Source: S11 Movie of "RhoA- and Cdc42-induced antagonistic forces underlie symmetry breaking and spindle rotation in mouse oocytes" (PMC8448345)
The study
The authors film metaphase II mouse oocytes after ethanol activation, which makes them resume meiosis II without sperm. They test what RhoA signalling (cytokinesis) and Ran/Cdc42 signalling (cortical actin) do to the position of the spindle and chromosomes and to movement of the cytoplasm.

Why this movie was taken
It combines two inhibitions. Both oocytes are activated and in Y-27632, an inhibitor of the kinase ROCK1, used to block furrow ingression. Left: Y-27632 with the DNA marker alone. Right: Y-27632 plus Cdc42T17N, a dominant negative form of Cdc42. Yellow is H2B-mCherry (DNA), a maximum projection of 20 confocal planes; grey is brightfield, a single plane, in which cell outline and cytoplasmic particles can be followed. The spindle itself is not labelled. One frame every 2 min, 37 °C, printed clock 0 to 106 min. Scale bar 10 µm.

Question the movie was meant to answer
With ROCK1 inhibited, how do the DNA, the cytoplasmic particles and the cell outline behave over time, and does this differ when Cdc42 is also inhibited?

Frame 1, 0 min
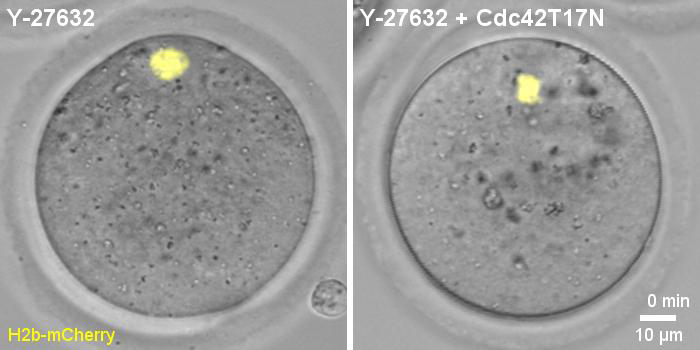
These are mouse eggs arrested at metaphase II and released by ethanol, which stands in for sperm by triggering the calcium rise that lets sister chromatids separate. Normally the spindle lies parallel to the cortex. Chromatin-derived Ran-GTP activates Cdc42 in the overlying membrane, and Arp2/3 builds an actin cap there. In metaphase II eggs, cytoplasm flows away from the cap along the cortex and back toward it through the cell centre, which helps hold the spindle at the cortex (PMC4966953). In anaphase, RhoA acts through ROCK and myosin II to ingress a furrow; the spindle rotates and one chromatid set leaves in the second polar body. Here Y-27632 weakens the contractile arm in both eggs, and Cdc42T17N also removes the polarising arm in one, so the pair asks which forces move chromosomes and cytoplasm.

Each egg still holds a single H2B-mCherry mass, so the chromatids have not visibly separated, and neither has a furrow. With Y-27632 alone, the near edge of the DNA lies about 4 µm beneath the cortex in a zone with few particles, probably the spindle and cap region, and the membrane above it is already raised by 1-2 µm as a low dome. With Cdc42T17N the outline is rounder and the near edge of the compact DNA sits about 10 µm deep; Cdc42T17N is known to detach some metaphase II spindles from the cortex (PMC3690527). Its particles are clumped, but other Cdc42T17N eggs in this study have finely scattered particles, so the clumps may be particular to this egg. One frame cannot show streaming.

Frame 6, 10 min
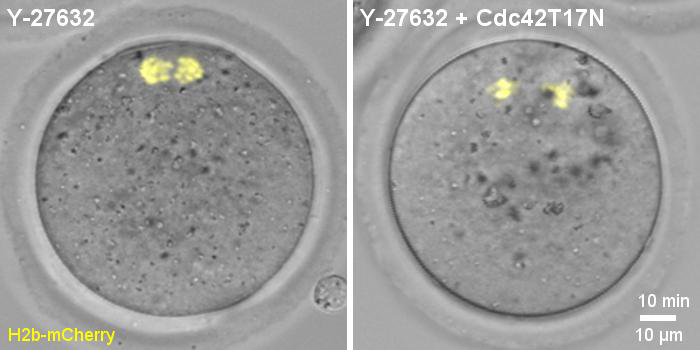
Both eggs have entered anaphase II: separase has presumably cut the centromeric cohesin, and the spindle is pulling the sister chromatids apart. The single H2B-mCherry mass stretches by 2-4 min and becomes two sets by 6-10 min, so neither full ROCK nor full Cdc42 activity seems necessary for segregation itself. By 10 min the sets are about 16 µm apart with Cdc42T17N and 10 µm apart with Y-27632 alone. That need not mean faster separation, because the broad, rounded sets in the Y-27632 egg suggest a spindle axis tilted out of view.

In both eggs the sets still lie side by side, roughly parallel to the cortex, with no obvious rotation or furrow. With Y-27632 alone, the dome over the chromatids has flattened by nearly 2 µm and the DNA has moved inward with it, so its distance from the membrane is unchanged. Spindle and overlying cortex are shifting together, perhaps because residual contractility or cap actin is remodelling there. With Cdc42T17N, the outline stays round and the large particle clumps barely move. Neither egg yet shows cytoplasm streaming toward or away from the chromatin.

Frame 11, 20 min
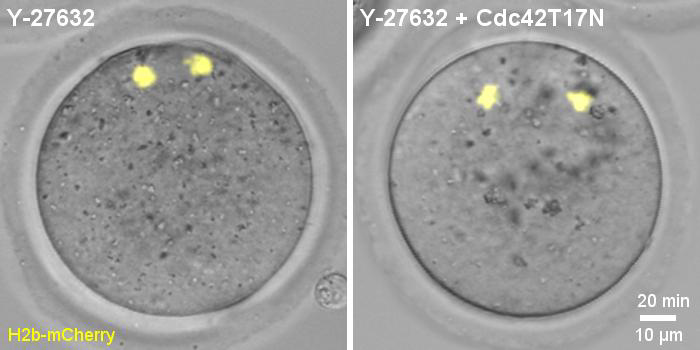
Late anaphase continues in both eggs. Chromatid sets move from about 10 to 16 µm apart with Y-27632 alone and from 16 to 25 µm with Cdc42T17N. The spindle is probably elongating now (anaphase B), by midzone microtubule sliding and growth. Each set also compacts into a tight mass. With Y-27632 alone, one small piece of chromatin lags between the sets from 12 min and then trails one of them, probably a chromatid slower to be pulled in.

The eggs are starting to differ in geometry. With Y-27632 alone, one set edges toward the cortex and its sister sits about 3 µm deeper, a slight tilt that could be the start of rotation, while a faint raised contour appears over the shallower set. With Cdc42T17N, both sets separate under a round outline, as expected without a polarised cap.

Neither egg shows a furrow. With Y-27632 alone, particles in the centre start to drift toward the chromatin, at less than 0.1 µm/min and so too slowly to see between neighbouring frames. This is the direction of cap-driven flow, not the inward flow expected from an ingressing furrow. The Cdc42T17N particles show no such drift.

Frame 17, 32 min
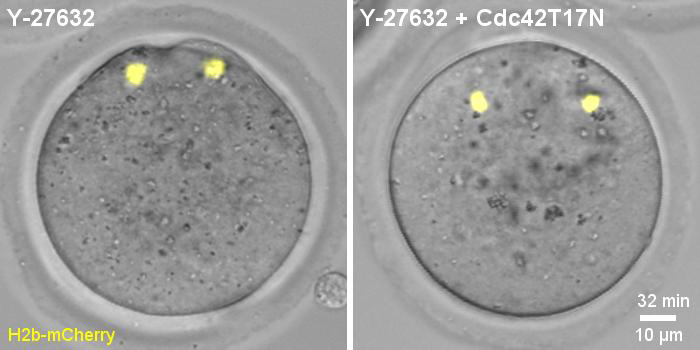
The Y-27632 egg now streams. Particles in its centre move toward the chromatin at about 0.1 µm/min, and those along its sides move back the other way at about 0.07 µm/min, a two-sided fountain. Metaphase II eggs circulate in this pattern, driven by the actin cap (PMC4966953), so the cap is probably still driving flow while ROCK is inhibited. The Cdc42T17N egg has no such circulation, as expected if the flow needs Cdc42.

Both spindles are still elongating, at about 0.5 µm/min. The sets go from 16 to 22 µm apart with Y-27632 alone and from 25 to 31 µm with Cdc42T17N, so anaphase B, the likely cause, does not seem to need Cdc42 activity. The trailing chromatin with Y-27632 alone is drawn into its set by about 26-28 min.

The cortex also differs. With Y-27632 alone, a shallow dip deepens between the sets from about 24 min, beside a low bulge over one set. Residual RhoA-driven contractility could be starting a furrow it cannot ingress, or Ran/Cdc42-driven actin near the chromatin could be raising the membrane beside it. With Cdc42T17N the outline stays round, which favours a Cdc42 contribution. The Y-27632 pair has lost more than half its tilt and is almost level, so sustained rotation is not supported.

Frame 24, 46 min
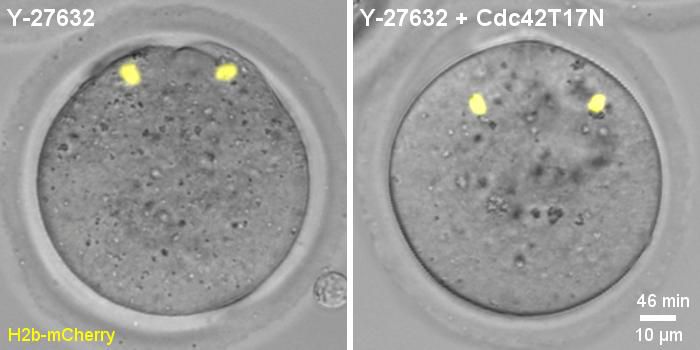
Streaming is strongest now in the Y-27632 egg. Its central particles move toward the chromatin at about 0.14 µm/min and its lateral particles return at about 0.09 µm/min, pushing cytoplasm toward the cortex that holds the chromatids. With Cdc42T17N, motion stays below about 0.05 µm/min and forms no such loop, and the clumps scarcely move.

The spindles are still pushing the sets apart, but now at different speeds. With Y-27632 alone, separation grows steadily from 22 to about 27 µm; with Cdc42T17N it slows markedly, from 31 to only 33 µm. The latter spindle, already longer, is probably nearing the limit of midzone extension, so the slowdown need not be a Cdc42 effect.

With Y-27632 alone, the dip between the sets sharpens into a small notch without ingressing, while the low bulge persists over one set. A shaded fringe beside the other set could be a second, out-of-focus bulge. Chromatin-linked Cdc42 actin could be shaping the membrane over each set, although weak residual furrowing could also make the notch. With Cdc42T17N the outline remains smooth; one set comes closer to the membrane mainly because it spreads sideways under a curved cortex.

Both pairs remain nearly level, further evidence against sustained rotation.

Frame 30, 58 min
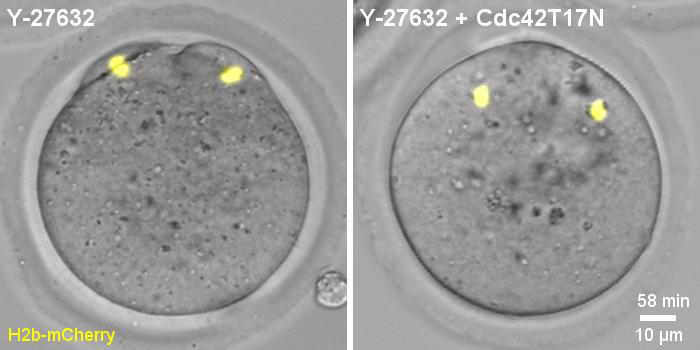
With Y-27632 alone, the egg is moving chromatin into its outer membrane bulges. From about 50 min one set shifts roughly 2.5 µm outward, and by 58 min it overlaps the fringe beside it, which widens and sharpens, supporting a second bulge there. The set's pinched look falls where the egg edge crosses it, so it need not mean the chromatin has split. The sister stays beneath its own bulge, and separation grows from 27 to about 31 µm while the notch persists without ingressing. In untreated anaphase II eggs, active Cdc42 gathers in two protrusions, one over each set (PMC3690527), so paired bulges fit continued Cdc42 signalling with furrowing too weak to close either off. Streaming toward the chromatin also continues at about 0.12 µm/min, so flow and cortical attraction could both push the sets outward.

With Cdc42T17N, spindle elongation has stopped at about 33 µm. The pair gradually turns by roughly 7°, yet both sets remain about 10-12 µm deep under a smooth cortex. Slow drift or slight torque could explain this; it is not cortical capture. Its clumps barely move and no circulation forms.

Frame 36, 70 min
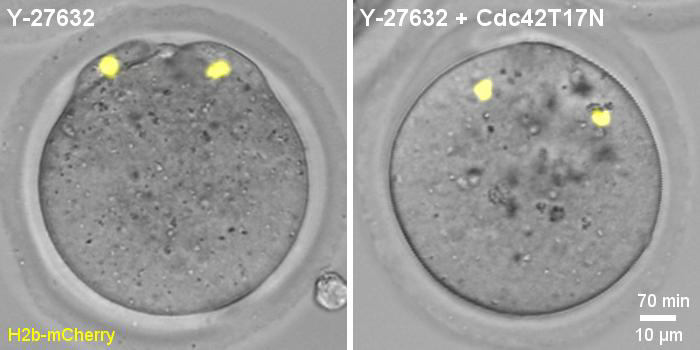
With Y-27632 alone, the spindle has stopped pushing the sets apart and the pair now shifts sideways together. Separation peaks at about 32 µm near 60 min and slips to 30 µm by 70 min, while both sets move about 3-4 µm in the same direction along the cortex; the leading set moves mostly before 64 min, its sister mostly afterwards. The notch barely moves, so this is not simply the egg turning. The spindle midzone probably still links the sets, letting one end follow the other.

The leading set now lies within its fuller bulge as one rounded mass, confirming that the pinched look was not a split. Particles appear in the bulge and its inner edge fades beside the DNA, suggesting it remains open to the egg. Continued Cdc42-driven protrusion without effective constriction would explain this. Central cytoplasm still streams toward the chromatin at about 0.1 µm/min, so the cap is probably still active.

With Cdc42T17N, separation is nearly steady (33-34 µm) and the axis turns another 6-7°. One set rises about 2 µm, but both remain roughly 10 µm deep under a smooth cortex. The continuing turn makes random jitter unlikely, but it still brings no bulging. Its clumps stay nearly in place, with no streaming loop to account for the turn.

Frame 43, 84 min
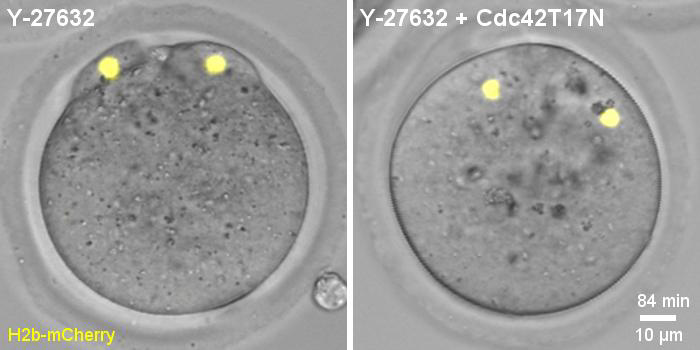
With Y-27632 alone, the second chromatin set now moves further into its bulge, so both sets lie within raised cortex. This set shifts about 1.5 µm outward, mostly after 76 min, and rounds up, while the first wavers without net progress. Separation stays near 29-30 µm, and both bulges and the notch persist, consistent with Ran/Cdc42 actin sustaining protrusions that too little contractility remains to pinch off. The stream toward the chromatin weakens to about 0.05 µm/min but keeps its direction and its return along the sides.

With Cdc42T17N, the turn described earlier has stopped; instead, the pair slides about 2 µm along its own axis at nearly constant separation (34 µm). The linked motion suggests a midzone still holds the sets together. The leading set slips past a neighbouring particle clump that barely moves, so egg rotation or bulk streaming is an unlikely cause. Mouse oocyte spindles lack centrosomes and astral microtubules (PMC4725770), so pulling by asters is unlikely too; residual actin forces are one possibility. This set comes within about 9 µm of the cortex while its sister recedes slightly, and the outline stays smooth, so neither is captured.

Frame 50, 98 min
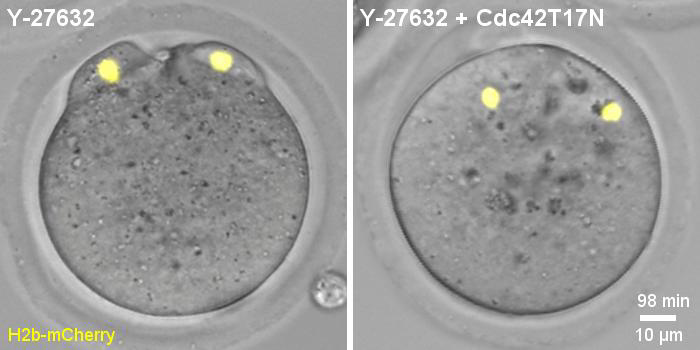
With Y-27632 alone, the egg keeps enlarging its two chromatin-filled bulges without cutting either off. The second set shifts about 2 µm further outward by 92 min and then holds, while its sister stays put laterally and settles roughly 1 µm deeper. Separation recovers to 31-32 µm. The bulges round up and their shoulders sharpen, and the inner edge across the first has largely faded, supporting an open connection with the egg. The notch looks steeper mainly because its flanks rise. This fits continued Ran/Cdc42 actin protrusion without enough contractility to constrict. Central particles again move toward the chromatin at about 0.1 µm/min and return along the sides, so the circulation has lasted for more than an hour.

With Cdc42T17N, the pair turns back by about 6-7°, mostly after 88 min, undoing part of its earlier turn at constant separation (34 µm). One set sinks to about 13 µm from the cortex and the other rises to about 7 µm, yet no bulge forms. A reversing turn past nearly stationary clumps, in cytoplasm that is not streaming, suggests weak, undirected forces on a still-linked spindle, perhaps from residual actin, rather than programmed rotation.

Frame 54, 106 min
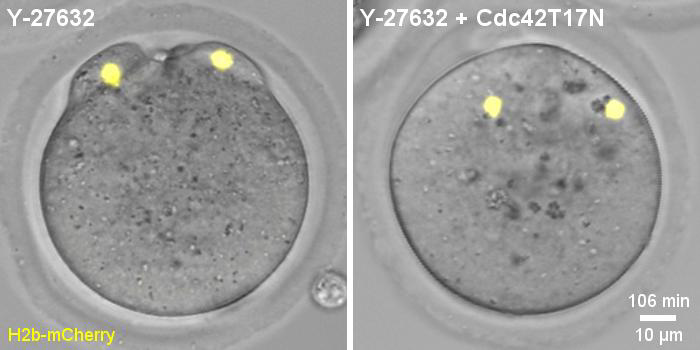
Both eggs reach the end of the movie without a polar body, and both chromatid sets remain in the egg. With Y-27632 alone, the two bulges and the uncut notch barely change; separation holds near 31 µm, and the first set settles about 1 µm deeper in its bulge. The protrusions have thus stabilised without being pinched off, as expected if cap actin supports them while furrow contractility stays too weak. Cytoplasm still moves toward them through the centre and away along the sides, at about 0.06 and 0.14 µm/min.

With Cdc42T17N, the pair turns another 5° in the recent direction at constant separation (34 µm), undoing most of its earlier turn. One set sinks steadily to about 15 µm from the cortex; the other edges to about 6-7 µm, under a membrane that still does not bulge. Neighbouring clumps stay put, so the linked spindle is probably moving rather than the cytoplasm.

In these two eggs, chromatid separation proceeds either way, but paired bulging and streaming toward the chromatin appear only without Cdc42T17N, suggesting that both need Cdc42 activity.

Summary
Ethanol activation releases sister-chromatid cohesion, and the unlabelled spindle then pulls the chromatids apart. Normally, chromatin signals through Ran and Cdc42 to build cortical actin, while RhoA, ROCK and myosin II constrict a furrow to release a polar body. Here chromatids split in both eggs by 6-10 min. Separation, probably extended by anaphase B, peaks near 32 µm around 60 min and then stays at 29-32 µm with Y-27632 alone; it levels off at 33-34 µm from about 46 min with Cdc42T17N.

With Y-27632 alone, the low dome over the DNA flattens by 10 min, and the cortex dips between the sets from about 24 min beside a low bulge. By 58 min a second bulge is apparent, and by 84 min both contain chromatin. The notch never closes, so residual contractility or outgrowth on either side may have formed it. From about 20 min the cytoplasm circulates slowly, toward the chromatin through the centre and back along the sides.

With Cdc42T17N, the outline stays smooth and no circulation forms. From 46 min the pair turns slowly, slides and then turns most of the way back, without bulging. Neither egg forms a polar body by 106 min.

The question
The movie gives a clear contrast between these two eggs. With ROCK inhibited, DNA segregates near the cortex without sustained rotation and the outline forms two chromatin-filled bulges around an uncut notch (58, 84 and 106 min). With Cdc42 also inhibited, DNA still segregates (20 min), but both sets stay inside a smooth egg to 106 min. This fits reports that active Cdc42 accumulates in two protrusions over the chromatid sets and that Cdc42T17N abolishes them (PMC3690527).

Particles also differ. With Y-27632 alone, they stream toward the chromatin at about 0.10-0.14 µm/min from 20 to 70 min, more weakly at 70-84 min, and still in that direction at the end. This is the pattern of metaphase II eggs (PMC4966953). An untreated anaphase egg in another movie of this study instead streams away from the division site at about 0.3 µm/min, as do Cdc42T17N eggs without Y-27632. ROCK inhibition therefore probably removes a furrow-driven inward flow and leaves the cap-driven one. With both inhibited, particles move no faster than about 0.05-0.07 µm/min in any region on average, and without a consistent direction. There is one egg per condition here, and the DNA started deeper with Cdc42T17N.

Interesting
1. Separation levels off at similar lengths, about 29-34 µm, despite different cortices. The midzone may set this limit independently of Cdc42. Confidence is low to moderate, because tilt can hide true length. Measure it in 3D with labelled tubulin and PRC1, and vary midzone sliding with kinesin inhibitors.

2. ROCK inhibition leaves protrusions, yet direct myosin II or myosin light chain kinase inhibition blocked cap protrusion in another study (PMC3179692). Actin growth may suffice here, or Y-27632 may leave some myosin active. An egg treated with the PLK1 inhibitor Bi-2536 in this study also grew two bulges without a furrow. Confidence that bulging survives failed furrowing is moderate. Image active myosin and Arp2/3 in the bulges, then inhibit each after they form.

3. With Cdc42T17N, the linked pair turns reversibly past nearly stationary clumps. I am fairly sure of the motion but not its cause: no circulation carries it, and mouse oocytes lack astral microtubules (PMC4725770). The clumps are already present at 0 min and absent from other Cdc42T17N eggs in this study, so they may be a feature of this egg. Depolymerise actin or microtubules after separation to see which stops the turning.

